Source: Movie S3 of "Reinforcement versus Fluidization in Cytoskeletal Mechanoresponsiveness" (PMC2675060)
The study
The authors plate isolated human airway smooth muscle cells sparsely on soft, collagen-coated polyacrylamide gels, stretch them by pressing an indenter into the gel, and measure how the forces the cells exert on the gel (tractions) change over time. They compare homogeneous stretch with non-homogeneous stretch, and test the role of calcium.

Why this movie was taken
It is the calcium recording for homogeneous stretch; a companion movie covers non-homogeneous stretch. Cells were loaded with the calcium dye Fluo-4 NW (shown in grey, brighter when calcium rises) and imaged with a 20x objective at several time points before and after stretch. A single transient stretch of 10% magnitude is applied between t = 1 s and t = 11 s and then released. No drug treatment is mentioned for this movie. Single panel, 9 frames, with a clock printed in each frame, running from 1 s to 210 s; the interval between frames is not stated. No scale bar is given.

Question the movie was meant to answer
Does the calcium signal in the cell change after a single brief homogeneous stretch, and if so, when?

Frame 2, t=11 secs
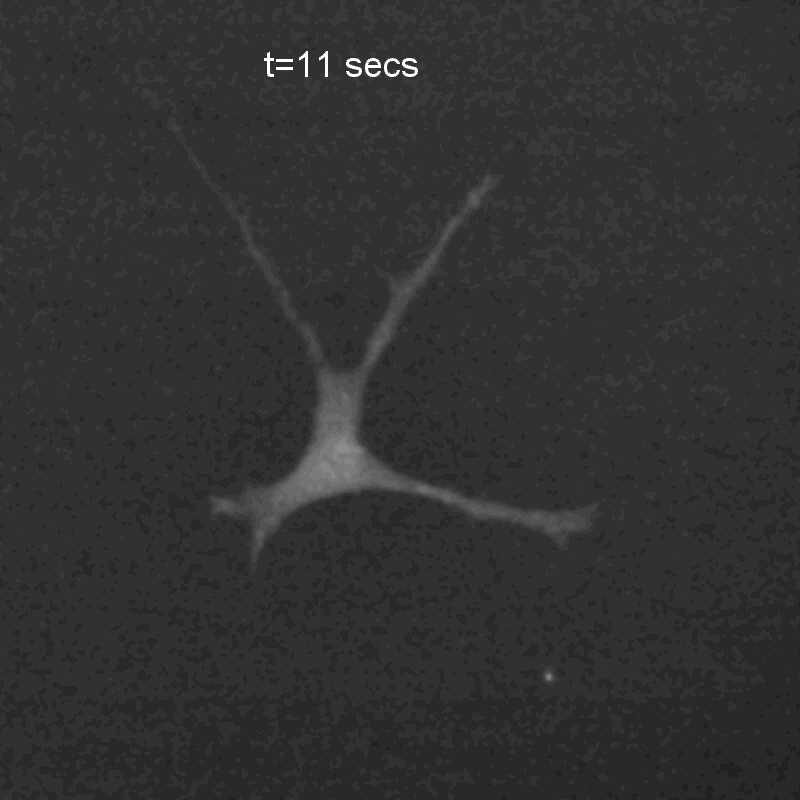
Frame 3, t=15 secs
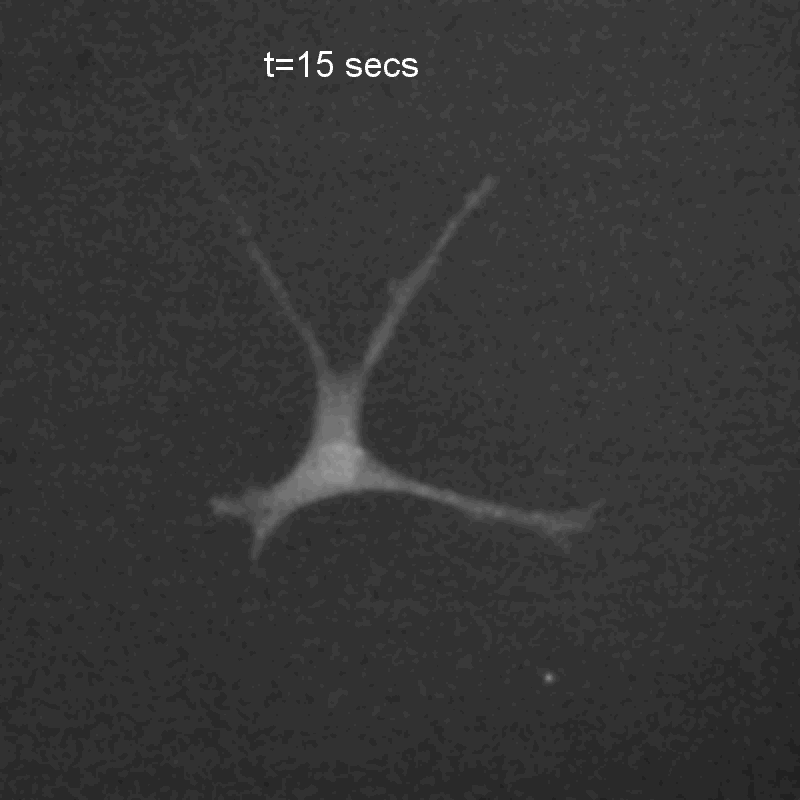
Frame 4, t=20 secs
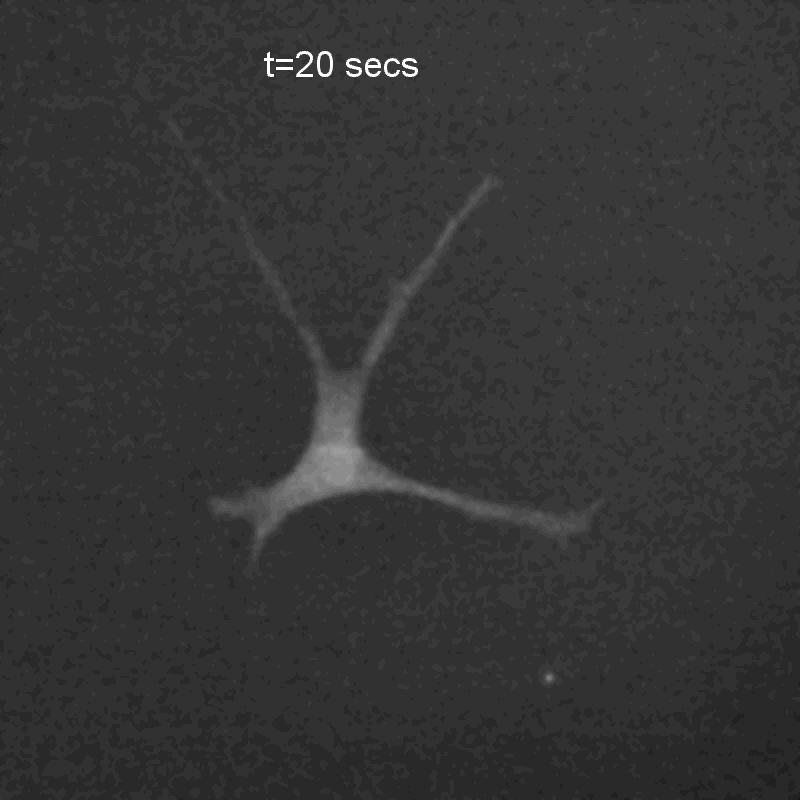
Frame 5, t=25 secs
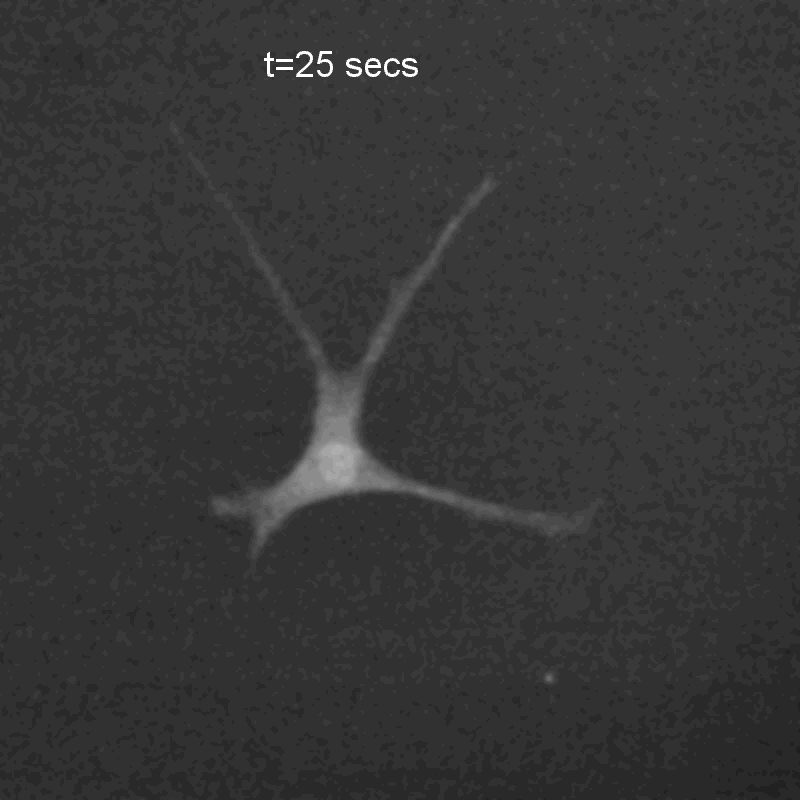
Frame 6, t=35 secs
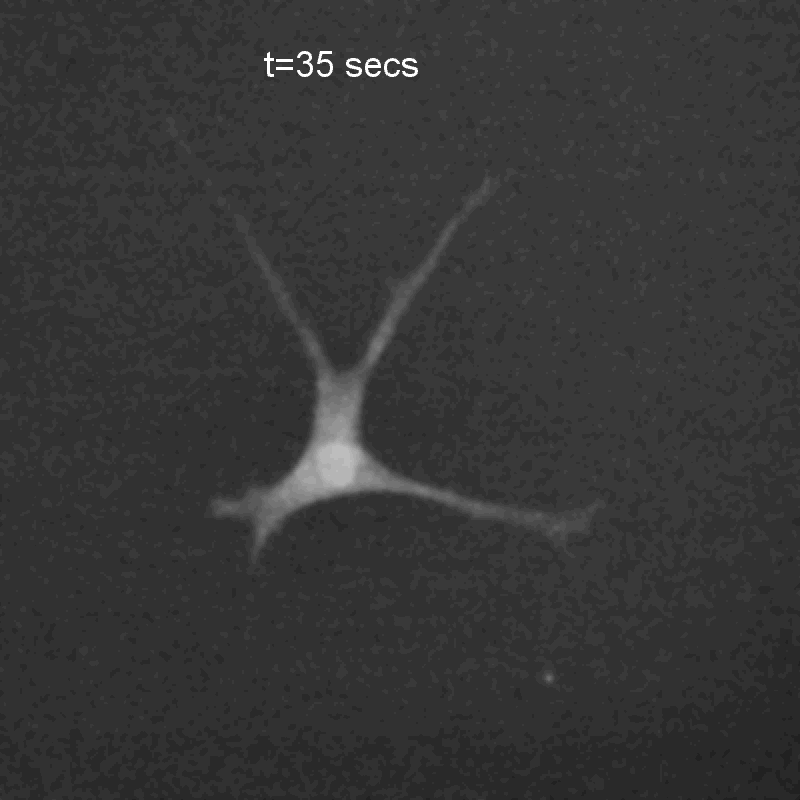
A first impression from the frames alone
Arm ends and cell body follow opposite calcium time courses after one brief stretch. Seen: the arm ends are brightest at 11 s, when the stretch is released, and fade through 60 s. The body goes on brightening to about 35 s. By 35 s the inner arms follow the body while the outer ends fall, so a gradient builds along each arm. Established: thin processes have a high surface-to-volume ratio, and sarcoplasmic reticulum can release calcium after entry. Inference: an early membrane-entry phase, clearest in the arms, may be followed by a slower store-driven phase in the body. The cell would then hold two compartments with separate clocks, which a whole-cell average would hide. Bleaching or dye loss in the thin arms could mimic part of the fade, but not the simultaneous rise in the body.

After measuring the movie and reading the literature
After stretch, two arm tips dim, body brightens
In one airway muscle cell given a single brief stretch, the calcium signal in the outer ends of two of its four arms fell by over a quarter between 11 and 35 seconds, while the cell body brightened by about half; a third, short arm followed the body and the fourth was too faint to judge.

What cannot be settled comes first: no drug, calcium-free, ratiometric or fast calcium recording exists here, so entry channels and stores are untested. What follows concerns one cell and one stretch.

A muscle cell with long thin arms need not handle calcium as one bag. In this cell, between 11 and 35 s, the outer thirds of 2 of 4 arms lost over a quarter of their signal (0.73 and 0.71 of the 11 s value), while the inner thirds of those arms rose to 1.28 and 1.41. The non-nuclear body rose to 1.40-1.49 and the nuclear region to 1.67. The short lower-left arm went with the body (outer third 1.15), and the thin upper-left tip was too faint. So "arm ends" as a class is too wide; "the two long, thick arms" is what the pixels support.

The timing is also less tidy than first described. The lower tip fell from 11 to 25 s and then held; the upper tip wavered to 25 s and then fell. From 35 to 60 s most of the body fell too. The true tip peak lies somewhere before 15 s, unsampled.

Optics is an unlikely cause. Focus drifts, but blurring the 11 s frame more than the reference spot requires removed only 2-4% of integrated tip signal. The upper tip did not broaden while losing 27% of its area; the lower tip broadened slightly, far less than blur would need. Unstretched controls lose about 3-4%.

The likeliest reading, inferred, is distance-dependent kinetics: thin distant ends fill and empty early, and the thick body takes longer. A later store-driven phase is possible. In the neck and inner upper arm signal paused, then climbed from 20 to 35 s. But other body regions did not pause cleanly, and background dipped at 20 s, so I lower this to 0.2. Published work makes it plausible: sparse stores in tips of elongated vascular muscle, influx before store release in stem cells.

The second calcium movie does not decide; its arms are dim and point both ways.

The paper plots the stretched-cell average, peaking near 35 s, without regions; Figures 1-4 and S1 show no calcium. The nearest paper opened, on endothelial cells on vibrated gels, already shows entry followed by store release. What remains new is a single-cell regional description. Line scans along arms in the authors' other seven stretched and four unstretched cells would test it.

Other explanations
1) Geometry alone, no second phase. FOR: established surface-to-volume logic. The main sign of a second phase is weak: a pause is clear only in the neck and inner upper right arm; nucleus and lower-left body still creep up, the right shoulder jumps at 15 s, and several regions dip together at 20 s, when background also dips (53.7 to 52.1), so the pause may be a lamp or exposure fluctuation. About 0.5.

2) Early entry plus store-driven second phase. FOR: 20 to 35 s climb of 1.46 in inner upper right arm against 0.77 in its tip; influx precedes store release in stem cells. AGAINST: as above, and no drug test. About 0.2.

3) Focus drift or tilt. FOR: reference spot loses peak. AGAINST: width-integrated loss, no broadening at the upper right tip, blur simulation. A very wide halo is not excluded. About 0.1.

4) Tip thinning or dye redistribution on release. FOR: single-wavelength dye. AGAINST: strain is 10%, tips look unmoved; not measured further. About 0.12.

5) Bleaching. Unstretched controls fall only 3-4%, against 27-29%; inner parts of the same arms rise. About 0.03.

6) Nuclear lag only. Non-nuclear body gains 1.40-1.49; contributes at most. About 0.05.

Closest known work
NEAREST: PMC3203865 (opened, passages). Endothelial cells on gels, local vibration; the response needs stretch-channel entry, then PLC/ER release to become global. Same two-step logic and gel setting; differs in cell and local stimulus; passages read show no tip decline during body rise.
PMC4337650 (opened, passages): stem cells, laser tweezers; influx faster than ER release.
PMC7576209 (opened, passages): vascular smooth muscle; stores perinuclear and sparse in tips, nuclear calcium slower in elongated cells; agonist, no stretch.
PMC9795003 (opened, passages): neurons; calcium faster in dendrites, larger and slower in soma.
PMC2917357 (opened; no match for calcium).
PMC9162487 (search result only): airway muscle stretch and ERK.
LEFT AS NEW: only the arm-versus-body description after a uniform stretch in one airway muscle cell.

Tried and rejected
Peak-only profiles replaced by width-integrated ones because focus drifts. Band half-widths of 4, 12 and 20 px gave the same direction. Defocus tested by blur simulation, reference spot, edge sharpness and fitted local arm width. Nucleus-only explanation tested with three non-nuclear regions and three backgrounds. The rule "arm ends in general" rejected: 2 of 4 fall, 1 rises, 1 unmeasurable. The second-phase claim lowered because the 11-20 s pause is not uniform and coincides with a background dip. Fold change from 1 s dropped because that frame is soft. Whole-cell raw ratio (1.34 at 11 s, 1.63 at 35 s) is well above the Figure S6 mean, so this cell is a strong responder or was averaged differently. Eight searches found no arm-versus-body map after uniform stretch in airway muscle.

